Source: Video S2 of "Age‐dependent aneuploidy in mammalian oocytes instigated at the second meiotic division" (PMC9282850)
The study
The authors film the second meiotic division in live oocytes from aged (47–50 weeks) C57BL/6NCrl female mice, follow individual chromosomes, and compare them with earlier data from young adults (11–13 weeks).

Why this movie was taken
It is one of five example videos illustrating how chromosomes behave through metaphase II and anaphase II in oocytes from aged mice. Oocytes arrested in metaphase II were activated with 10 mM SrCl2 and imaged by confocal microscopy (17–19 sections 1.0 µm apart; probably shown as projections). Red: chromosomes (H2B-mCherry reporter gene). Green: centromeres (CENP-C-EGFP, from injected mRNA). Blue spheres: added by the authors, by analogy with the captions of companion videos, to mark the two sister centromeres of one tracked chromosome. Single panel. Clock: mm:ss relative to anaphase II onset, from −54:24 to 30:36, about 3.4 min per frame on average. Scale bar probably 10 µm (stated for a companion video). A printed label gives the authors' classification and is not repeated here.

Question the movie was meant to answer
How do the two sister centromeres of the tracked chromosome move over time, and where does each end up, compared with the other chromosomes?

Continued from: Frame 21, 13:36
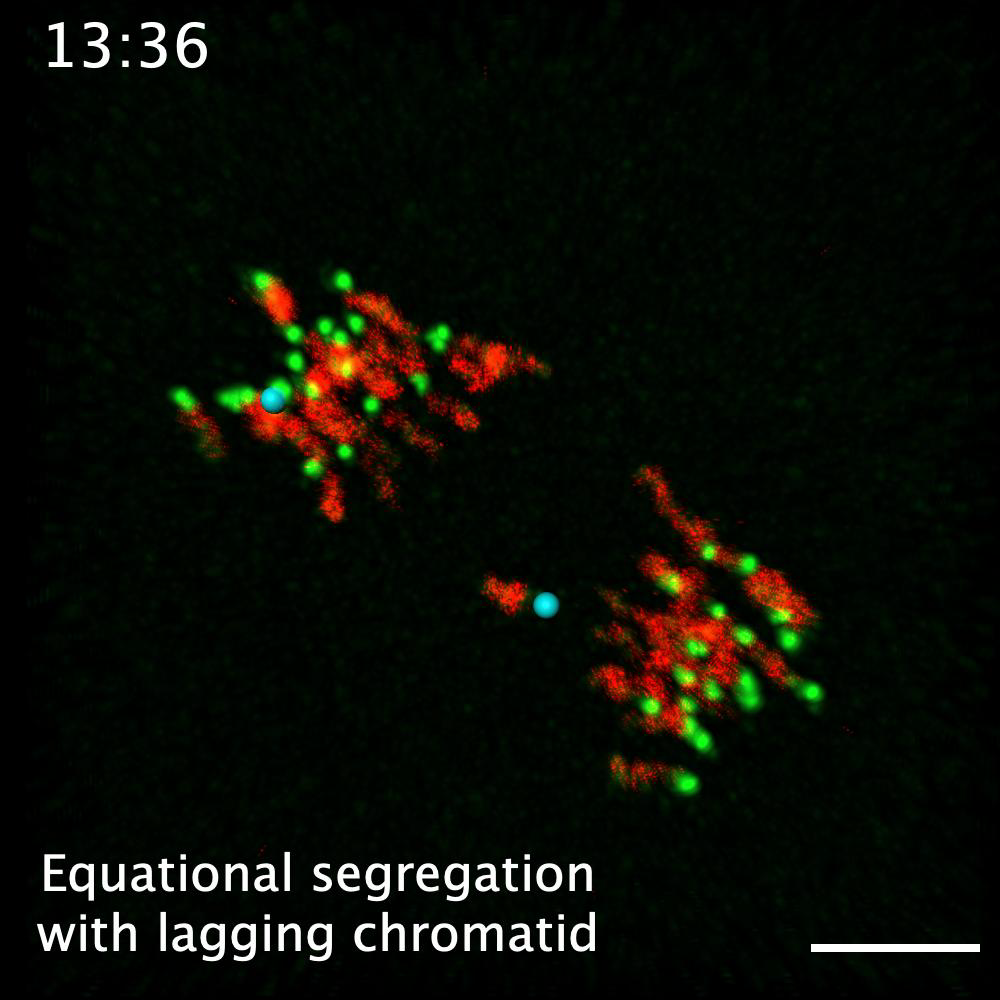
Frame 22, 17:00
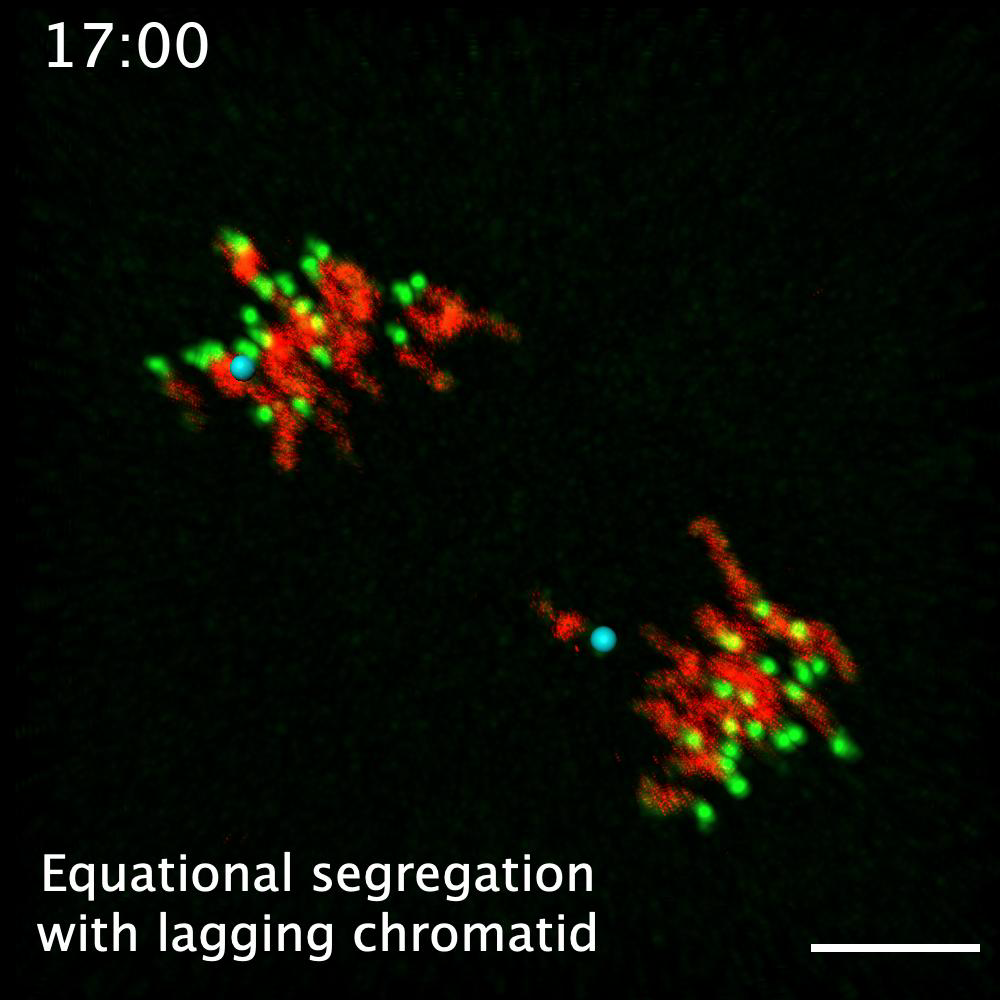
The lagging chromatid has begun to keep pace with its set. Its centromere advances about 3.9 µm, up from 2.8 µm, while many leading CENP-C foci in that set move roughly 2 to 4 µm. It has stopped losing ground and still trails the front by about 12 to 13 µm. That advance is more than spindle elongation alone should give chromatin so near the middle, so the correct pole is probably pulling harder, or opposing microtubules have let go or are lengthening more freely. This fits a weakening merotelic attachment, but a late attachment gaining strength would look similar.

Its H2B-marked arm now stretches into a thin tail behind the centromere, probably from drag. No bridge reaches the other set.

The sister moves only about 2.7 µm with its set, so poleward motion is slowing there. The sisters are nearly 27 µm apart, and the laggard lies just behind the arms trailing from its set, so it may yet rejoin.

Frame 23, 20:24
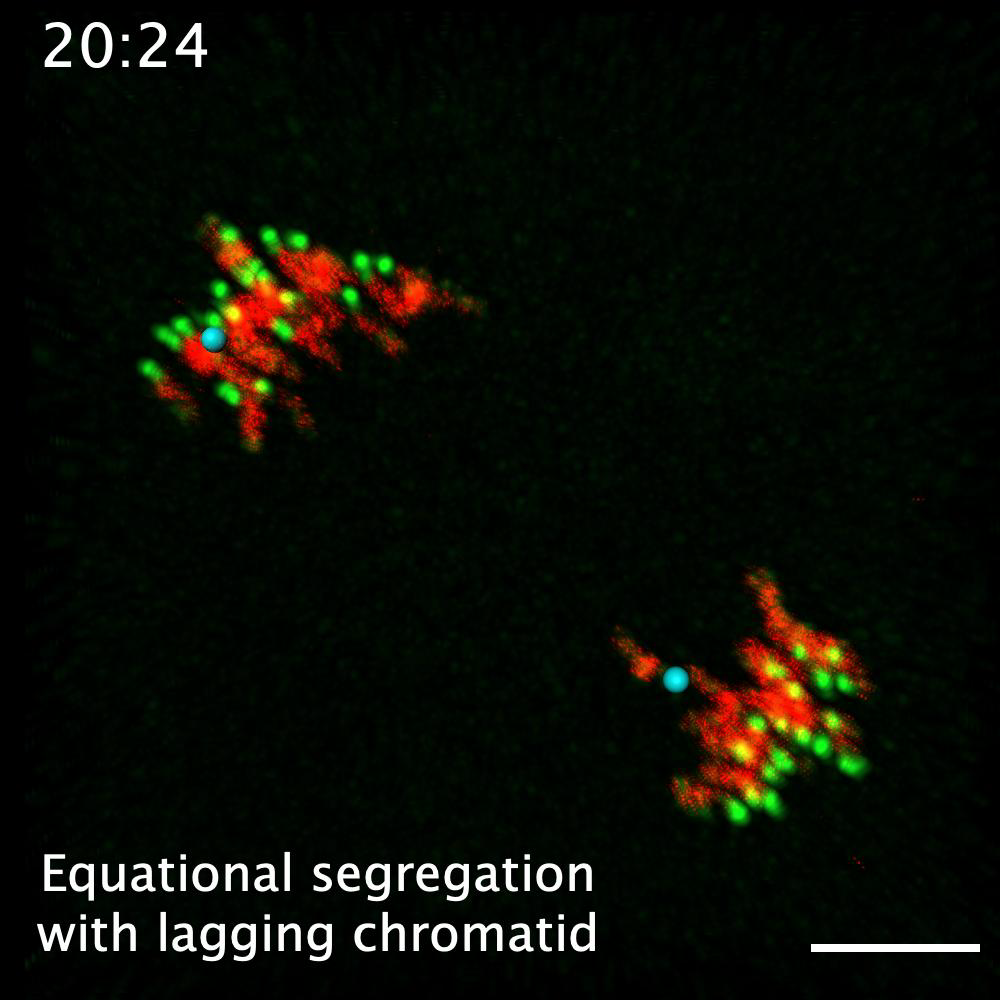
The lagging chromatid is now catching up. Its centromere advances about 4.9 µm, its largest step since it was left alone, while leading CENP-C foci in its set move only about 1 to 2 µm. The gap to the main front shrinks from about 12 to 13 µm to 9 to 10 µm. Its set has probably nearly finished moving on shortening kinetochore microtubules, whereas the laggard still has distance to cover. Steady acceleration suggests that opposing microtubules have released or yielded, though a strengthening late attachment remains possible.

The centromere now meets its set's trailing H2B-marked arms, at least in projection. Its own tail still points toward the midzone, and no bridge crosses it, so this chromatid has probably cleared the spindle middle.

The sister moves only about 2.3 µm, within its set, bringing the separation to about 34 µm. Arms trailing from the laggard's set draw closer to the front, so that set appears to be compacting as late anaphase proceeds.

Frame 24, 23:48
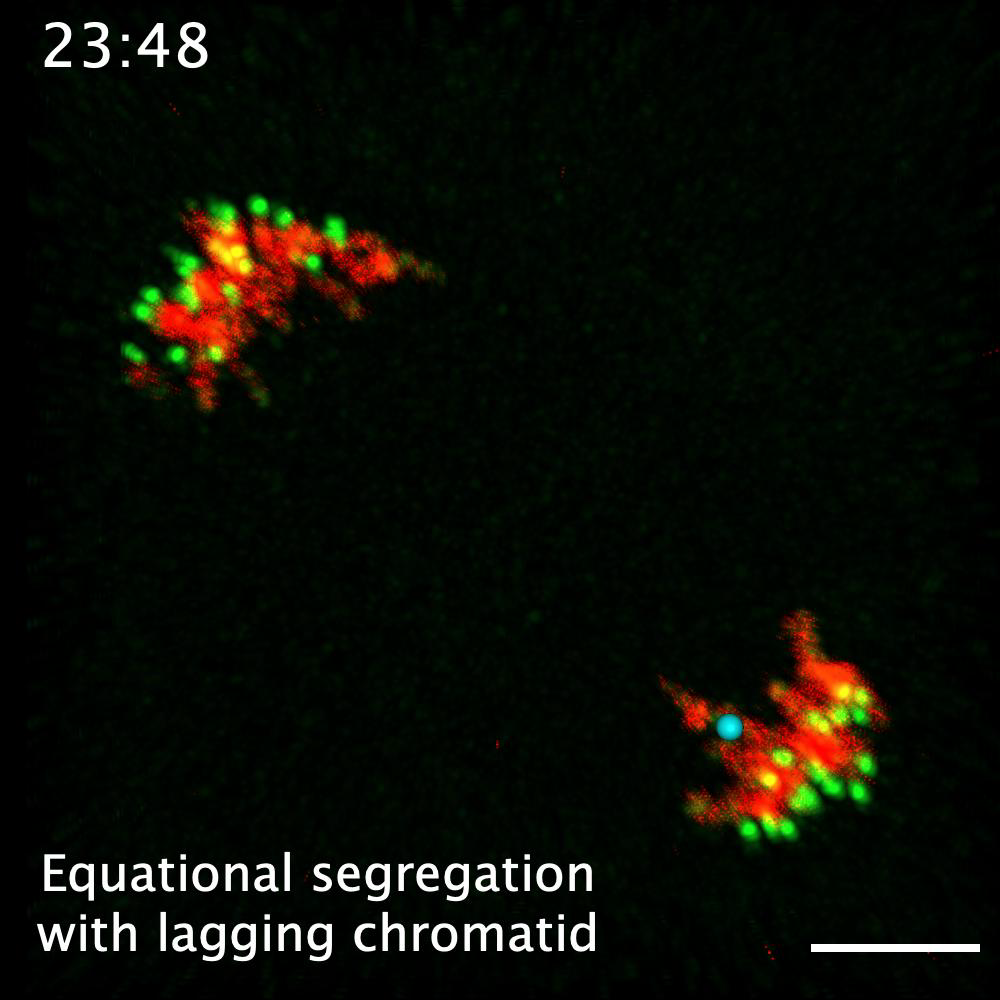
The oocyte is bringing the lagging chromatid into the correct set as both sets slow and compact. The laggard's centromere advances about 4.3 µm, slightly less than before, while most CENP-C foci in its set move only about 2 to 2.5 µm, so the gap to the front narrows from 9 to 10 µm to about 7 to 8 µm. Sustained rapid movement means any opposing attachment no longer holds it back appreciably, though the original cause remains unresolved. It now overlaps the set's trailing arms, with its own H2B-marked tail behind, and no bridge crosses the midzone.

The sister's marker is no longer visible, perhaps hidden by chromatin or no longer tracked, so its position cannot be measured. Nothing is seen leaving its set, so it is probably still there.

In both sets, trailing arm tips advance about 3 to 4 µm, more than most centromeres. Arms are therefore drawing in behind the kinetochores, consistent with late-anaphase compaction before each set becomes a single nucleus or is expelled in the polar body.

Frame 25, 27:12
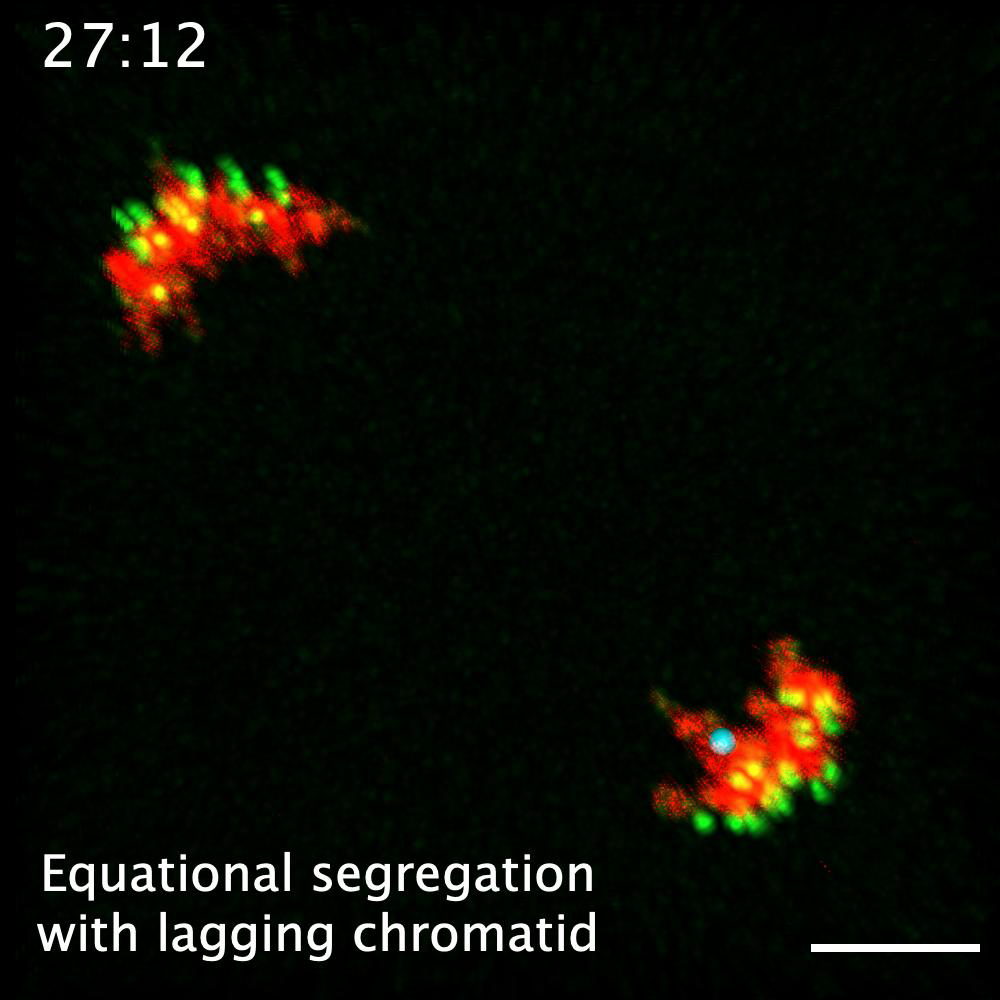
The lagging chromatid is being absorbed into the correct set, and its catch-up is slowing as anaphase ends. Its centromere shifts only about 1 µm, but both sets drift toward the far pole, probably from movement of the whole oocyte or spindle, and this masks part of its advance: its own set slips back by about 1 µm along the spindle axis. Relative to that set it gains about 1.5 to 2 µm, and its gap to the CENP-C front falls from about 7 to 8 µm to 5 to 6 µm. It now lies against the set's main chromatin, its H2B-marked tail still pointing toward the midzone, which no bridge crosses.

The sets separate by another 3 µm or so, probably mainly through continued spindle elongation. Both look denser, with arms merging, as expected of compaction before exit from meiosis. Fewer CENP-C foci can be resolved in the far set, and some at its outer end are gone, probably because they overlap as the set compacts or lie beyond the imaged volume. The sister remains unmarked, so its final place is inferred, though nothing visible has left that set.

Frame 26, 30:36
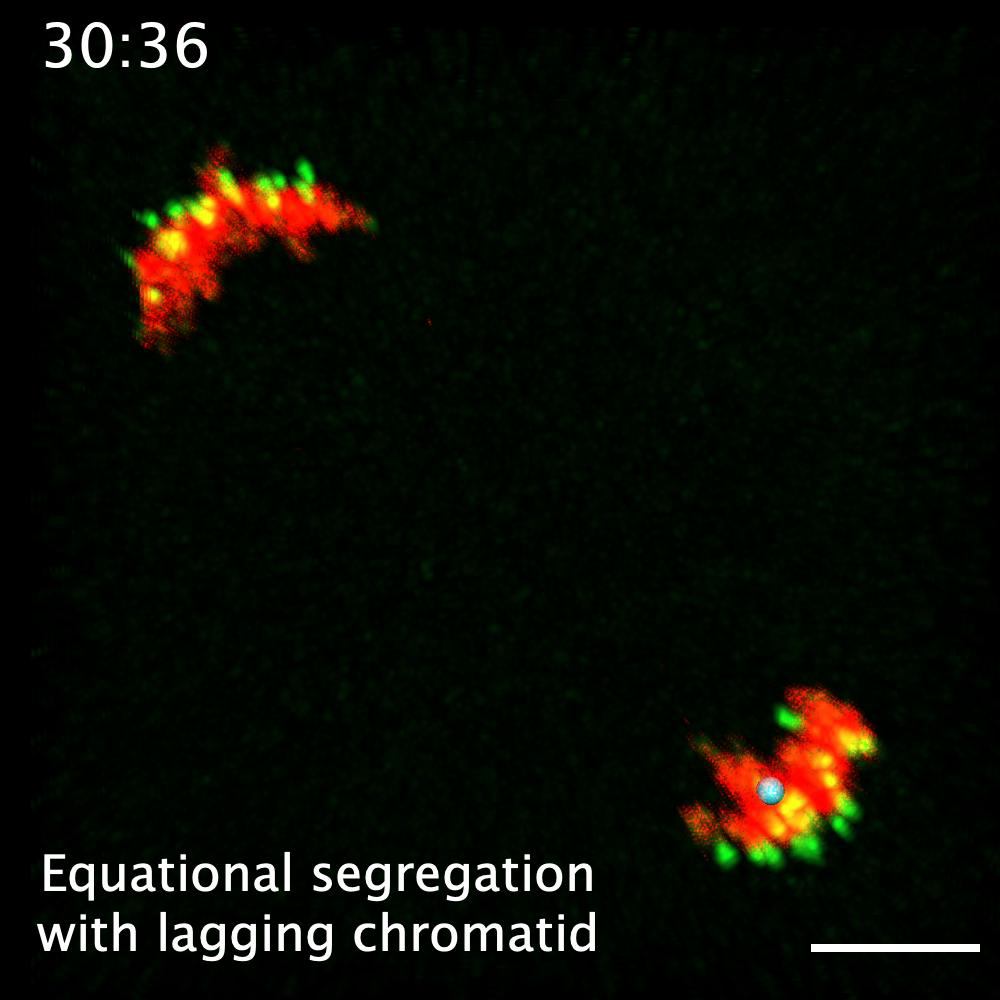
The oocyte finishes chromosome separation with its laggard delivered to the correct set. The tracked centromere moves about 4 µm, but the whole set shifts 2 to 2.5 µm the same way, so its real gain is nearly 2 µm, much like the last interval. It now sits inside the set's H2B-marked chromatin, about 4 µm behind the CENP-C front, its arm still trailing toward an empty midzone. The fault therefore delayed this chromatid without misdirecting it, as a merotelic attachment that yielded would do, though a late attachment remains possible. In young eggs too, 12 of 13 laggard-producing chromosomes still divided equally [PMC6680117].

The sets move another 1 to 2 µm apart, probably through residual spindle elongation, and both look more continuous as arms draw in. Only one faint, streaked CENP-C focus appears along the far set's outer edge, and the number of resolved foci there does not recover, so whether the missing ones left the imaged volume or merged with neighbours stays open. One focus in the laggard's set now faces the midzone, perhaps because chromatids are reorienting as pulling slackens. The sister's final place is still inferred, but the visible outcome fits one sister per set.

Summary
In the metaphase II egg, cohesin holds sister chromatids together while kinetochore microtubules pull them toward opposite poles. Releasing the arrest lets separase cut that link. From -54:24 to 00:00 the aged oocyte kept its chromosomes in one restless plate. The tracked sisters moved together within it, their projected gap falling from about 2.8 to 0.7-1.4 µm, which suggests low tension, and crossed to the opposite face after -13:36. A pair at the plate end probably parted first, by 00:00 to 03:24. The tracked sisters parted clearly between 03:24 and 06:48. One joined its set's front. The other reversed direction and by 10:12 lay alone between the sets, about 10 µm behind its own front. It accelerated through 20:24 as the others slowed, then merged with the correct set by 30:36. Spindle elongation probably added to the separation of the sets, which compacted late. Merotely, meaning one kinetochore held by both poles, explains the delay well, but a weak or late attachment remains possible because microtubules were unlabelled.

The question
The movie answers the question clearly for the laggard and partly for its sister. The two centromeres travel as a linked pair until anaphase onset (-54:24 to 00:00), then move to opposite sides. By 10:12 they are about 13 µm apart: the sister is near the front with its neighbours, while the laggard is just past the spindle middle. At 20:24 they are about 34 µm apart, with the laggard meeting its set's trailing arms. At 30:36 it lies inside that set, about 4 µm behind the CENP-C front. The sister is unmarked from 23:48, so its final position is inferred, but nothing visible left its set. The outcome fits one sister per set, with only one delayed. A single example cannot show that age caused this: 15% of young eggs also showed laggards, and 12 of 13 laggard-producing chromosomes there divided equally [PMC6680117].

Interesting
1. The pair's gap shortened well before anaphase, and the laggard began on the face away from its destination. In the companion movie of normal segregation, the tracked sisters stayed about 3 µm apart until onset. Low tension from a faulty attachment may therefore precede lagging; in young eggs a short gap and tilt marked such chromosomes, whereas position did not [PMC6680117]. I am confident of the sequence, but not of the cause. Many tracked pairs, with cold-stable microtubules imaged after fixation, could test this.

2. Two CENP-C foci at the plate end went from about 2 µm apart at -03:24 to 5 µm at 00:00 and 11.5 µm at 03:24, along the spindle axis, while the main plate was still one mass. They are probably sisters that parted first, through weaker cohesion or less crowding at the rim. I am moderately confident of the pairing, but not of the cause. Finer time and depth sampling, with every pair tracked, would help.

3. The sets end nearly 50 µm apart front to front (if the bar is 10 µm), as crescents concave toward the midzone. Chromatin centres reach about 46 µm here and about 40 to 43 µm in companion movies of normal segregation and of co-segregation, so wide separation is not peculiar to this laggard. The sets might be nearing opposite cortex, with little spindle rotation or normal polar body formation. That explanation is speculative. Labelled membrane and tubulin, with longer imaging, would test it.

